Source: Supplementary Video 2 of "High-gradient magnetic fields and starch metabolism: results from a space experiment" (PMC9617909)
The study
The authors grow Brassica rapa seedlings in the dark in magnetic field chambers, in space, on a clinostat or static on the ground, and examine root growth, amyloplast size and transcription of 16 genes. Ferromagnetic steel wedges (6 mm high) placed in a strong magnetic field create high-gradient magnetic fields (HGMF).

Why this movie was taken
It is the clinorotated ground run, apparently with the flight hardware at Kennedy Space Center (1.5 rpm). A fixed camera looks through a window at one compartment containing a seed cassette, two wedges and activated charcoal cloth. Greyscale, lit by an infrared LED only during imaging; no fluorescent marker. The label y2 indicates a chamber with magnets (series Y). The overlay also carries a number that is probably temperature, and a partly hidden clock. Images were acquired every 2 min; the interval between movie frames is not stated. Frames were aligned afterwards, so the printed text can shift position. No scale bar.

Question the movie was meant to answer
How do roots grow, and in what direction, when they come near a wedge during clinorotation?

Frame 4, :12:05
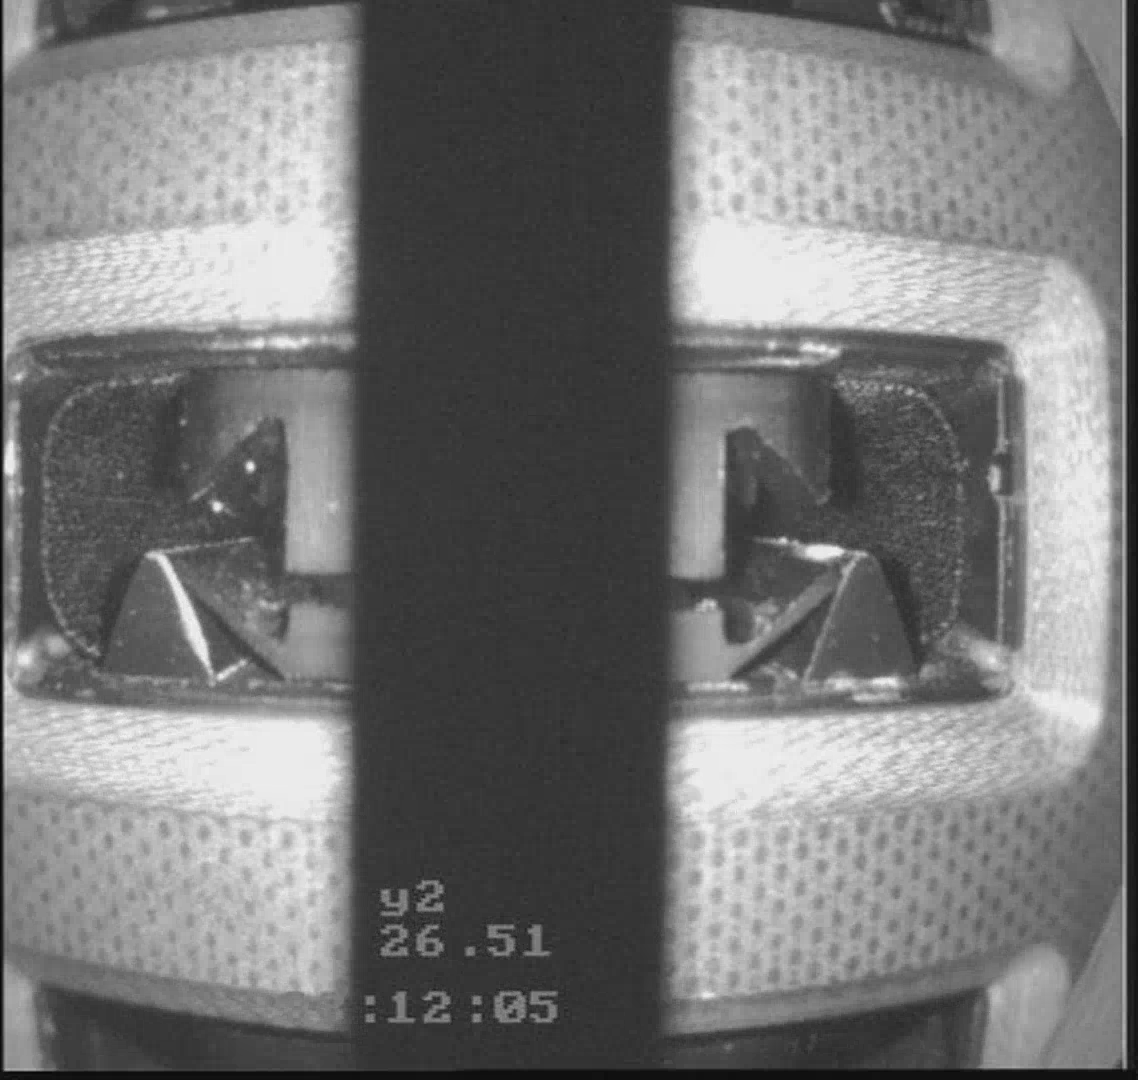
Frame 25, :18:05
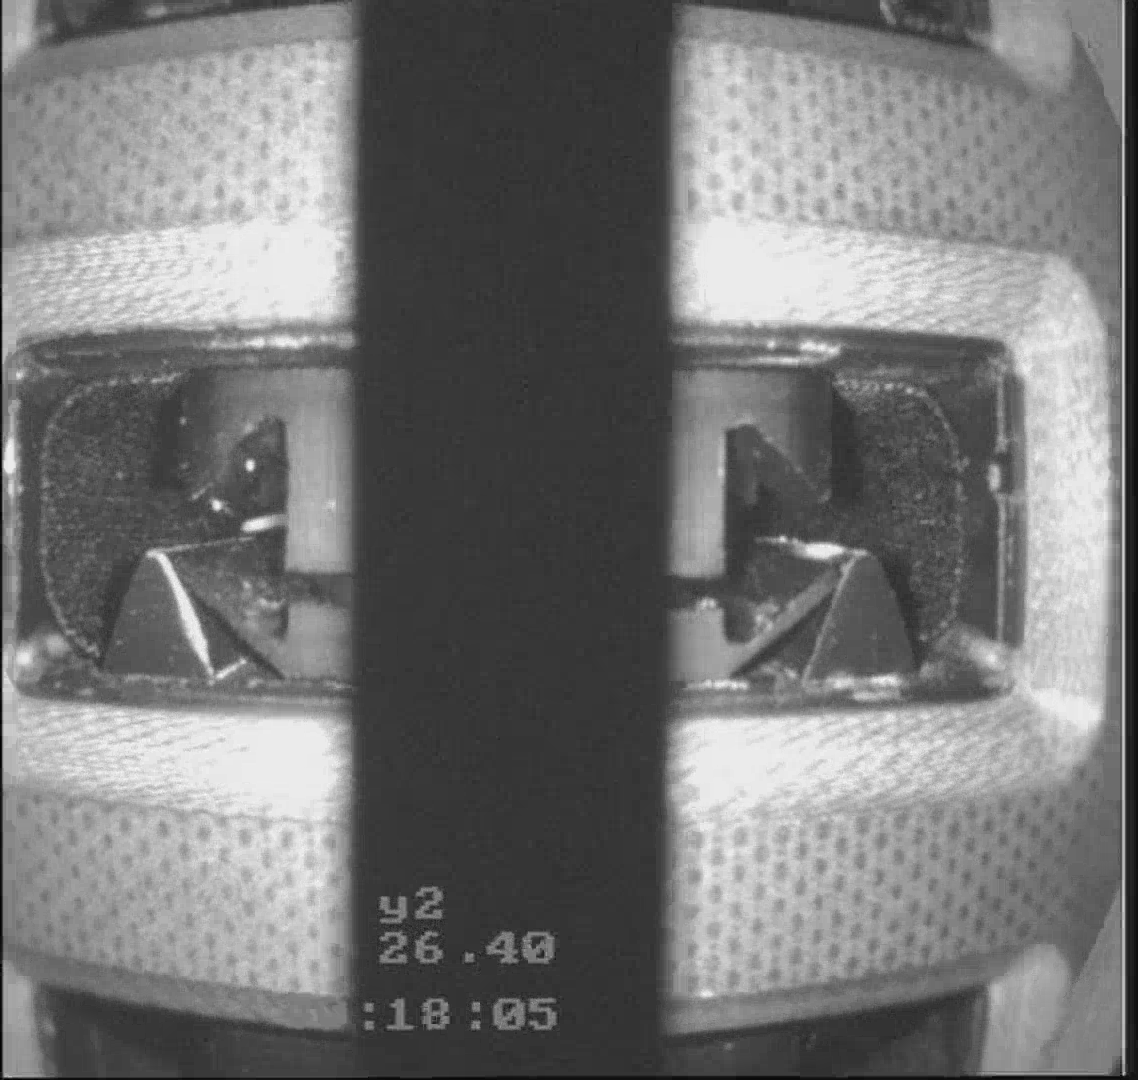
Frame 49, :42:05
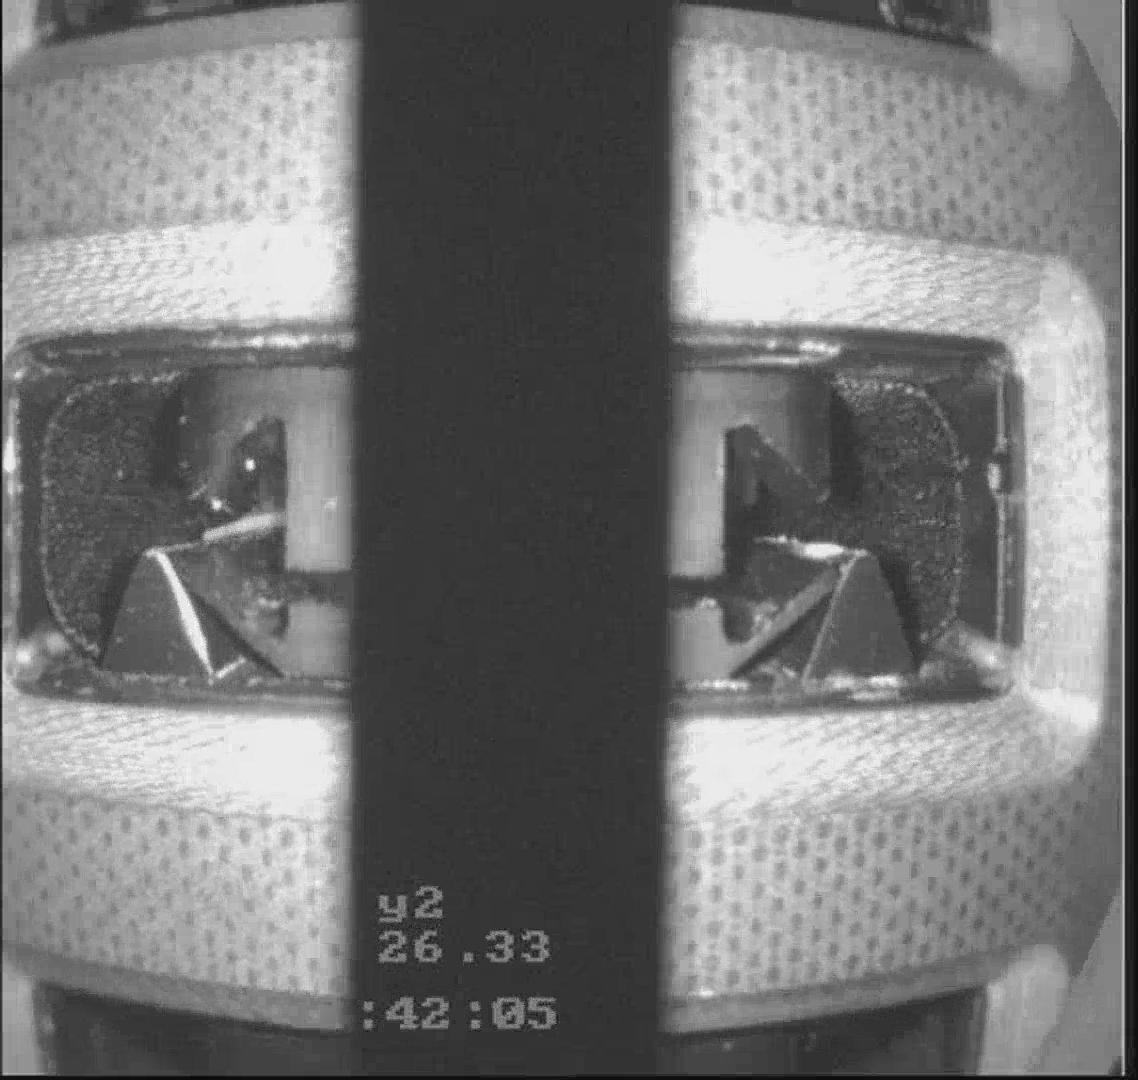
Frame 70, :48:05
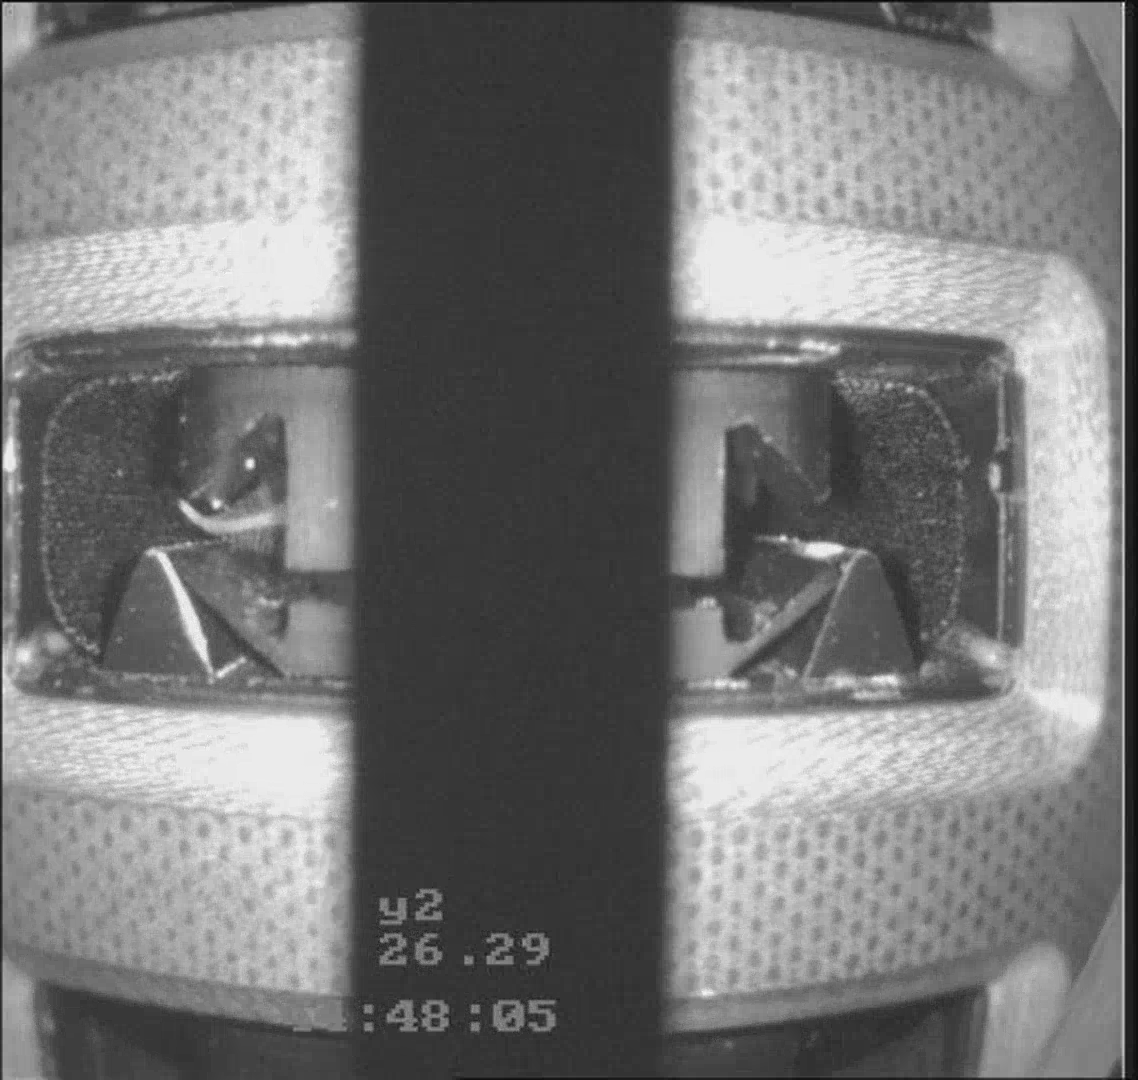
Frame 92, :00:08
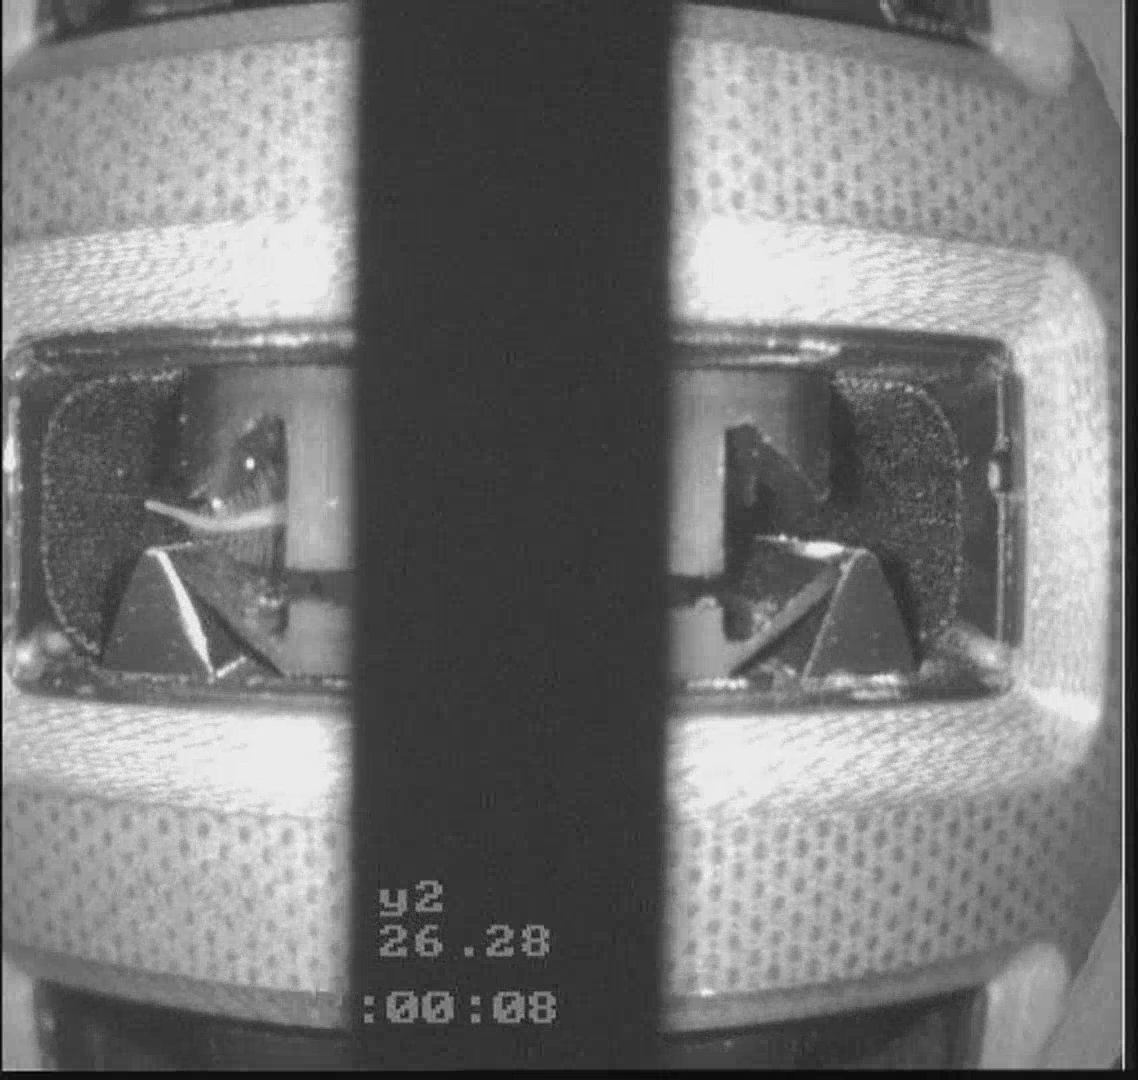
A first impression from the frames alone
Tip stops advancing outward for about 1.5 h while it lifts off the ridge: arrest and pivot, not only gradual steering. From frame 48 to 63 the first root's tip stays at nearly the same distance from the cassette while moving steadily away from the steel. Outward travel resumes only after frame 63, as the bend opens. Between frames 49 and 52 the segment just behind the tip, previously inclined towards the wedge, also flattens, so more than the newest tissue moves. Inference: a tip steered by displaced amyloplasts could produce this by bending strongly enough to cancel its outward component. An abrupt onset as the tip meets the ridge in projection, then lifting of the subapical segment, also fits a tip that touched steel and pivoted. The notes give heading and total length but do not separate outward travel from lift. Touch and magnetic force predict different bend origins.

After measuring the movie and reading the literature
Root turns abruptly at a magnetised wedge
In one time-lapse, a seedling root on a slow rotator grew at a slant until it lined up with the edge of a magnetised steel wedge, then swung away so sharply that its tip made almost no outward progress for about an hour although the root kept lengthening; whether it touched the steel cannot be seen.

A Brassica rapa root emerging beside a magnetised steel wedge was filmed on a slow clinostat. The first reader said its tip stops moving outward for about 1.5 h while lifting off the wedge's ridge, and suggested contact and pivoting. Contact cannot be tested: there is one camera view, no movie of non-magnetic wedges, and no access to the 2 min originals.

The observation holds, for this one root. After correcting hardware jitter against the wedge itself, outward tip speed is steady at about 1.5 px per 6 min frame until frame 48, falls to 0.34 over frames 48-63 (almost nil in 52-62), then overshoots to 2.4. Meanwhile the tip rises 42 px. "Arrest" is the wrong word, however. The root keeps elongating at 1.63 px per frame, within its normal range. The halt arises because the last 20-30 px bend until the tip points nearly at right angles to its path; tissue nearer the base barely moves.

The departure is abrupt: the tip jumps 8.5 px and swings 29 degrees within one interval, then keeps turning for another hour. For about 40 min beforehand its lower edge sits within 1-2 px of the ridge line, moving roughly level although pointing about 30 degrees at the wedge. That looks like sliding on an edge, but my kinematic test did not confirm it: equal excess sideways motion occurs in frames 63-69, away from the ridge. Touch-type bending is a known response, and roots meeting a barrier can bend suddenly.

The spaceflight movie, also one root, is the only comparison. Both roots turn away near the ridge, and both stop moving outward while lengthening. Only the clinostat root turns abruptly: resampled to 18 min it peaks at 106-186 deg/h, against about 48 in space. The space root keeps a projected gap of about 8-10 px. Contact with the ridge should close the gap in any view, so that root probably turned without touching it (inference; faint root hairs cannot be excluded). Contact is thus not needed for deflection, and magnetic steering remains a live explanation for both. The earliest bending lies close to the tip, which favours a gravity-like response, though resolution is poor. Against steering alone, clinostat amyloplasts are the smallest, yet this turn is the faster one.

The paper calls this video unambiguous evidence of magnetic curvature and reports no tip kinematics or contact test. It also reports 65 of 80 curved roots without magnets.

Verdict: observation confirmed, interpretation partly supported. Abrupt turn yes, growth arrest no, contact plausible but unproven (about 45%). This is a new case of known obstacle or tropic bending.

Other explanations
1. Magnetic steering alone (amyloplasts repelled from the edge), about 37%. For: authors' account; Video 1 turns with a projected gap; wedge force given as about 0.6 g; earliest change 5-17 px behind the tip, the distal start expected of a gravity-type response. Against: growth towards the wedge until in line with its edge, then 29 deg within 6 min; smallest amyloplasts on the clinostat, though vibration of this hardware may also alter responsiveness.
2. Other growth movements (circumnutation, hydrotropism, clinostat effects), about 12%. For: 65 of 80 roots curved in the non-magnetic chamber, within the cassette around the paper; the bend later reverses. Against: both filmed roots turn beside the ridge, but n=2.
3. Purely passive event (hardware flex, water film, sticking and release), about 5%. For: one-frame onset; flexing hardware. Against: bending continues smoothly for about 1 h.
4. Registration, compression or splice artefact, about 1%: wedge, bright spots and cassette show only the 2 px jitter.

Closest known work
Nearest: PMC9617909 (source, opened): same root and video, deflection attributed to HGMF. Left as new: the time course of the turn, the halt without growth arrest, and the unresolved contact question.
PMC6972528 (opened; commentary on Lee et al. 2020, original not opened): Arabidopsis roots bend within 20 min of touching a barrier; touch bending starts in the central elongation zone, gravity bending in the distal zone. Same: rapid bend away from an object. Differs: verified barrier, no magnet.
PMC5066484 (opened): poplar roots against a force sensor; elongation falls, then sudden buckling in the growth zone, the bend moving away from the tip. Same: sudden bend, bend left behind. Differs: head-on rough sensor, two cameras; the elongation fall is not established here.
PMC12100457 (passages read): gradient magnets on a clinostat alter Arabidopsis root curvature; cites Kuznetsov and Hasenstein 1996 (not opened) for wedge-induced curvature.
PMC9861679 (passages read): clinorotation at 0.2 rpm curves roots, continuous 3 rpm does not; 1.5 rpm lies between.

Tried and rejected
Growth arrest: rejected, length keeps increasing. Elongation dip at f48-52: dropped, 6 of 62 windows are lower. Travel/heading mismatch as proof of sliding: rejected, f63-69 shows the same excess sideways motion away from the ridge. Rate difference between movies as a sampling artefact: rejected, survives resampling to 18 min. Far-side registration left the 2 px jitter; wedge registration used instead. First edge measurement in Video 1 was clipped by its search window and redone. Traces of Video 1 before about f57 and of the main movie after about f111 fail and were not used. Duplicated frames in the Video 1 slow phase: excluded. Video 1's slow phase (f74-81, about 4 px/h against 10-12 before) occurs with a projected gap, so slowing is not evidence of contact. Second main-movie root (f114-125): too short before fixation.

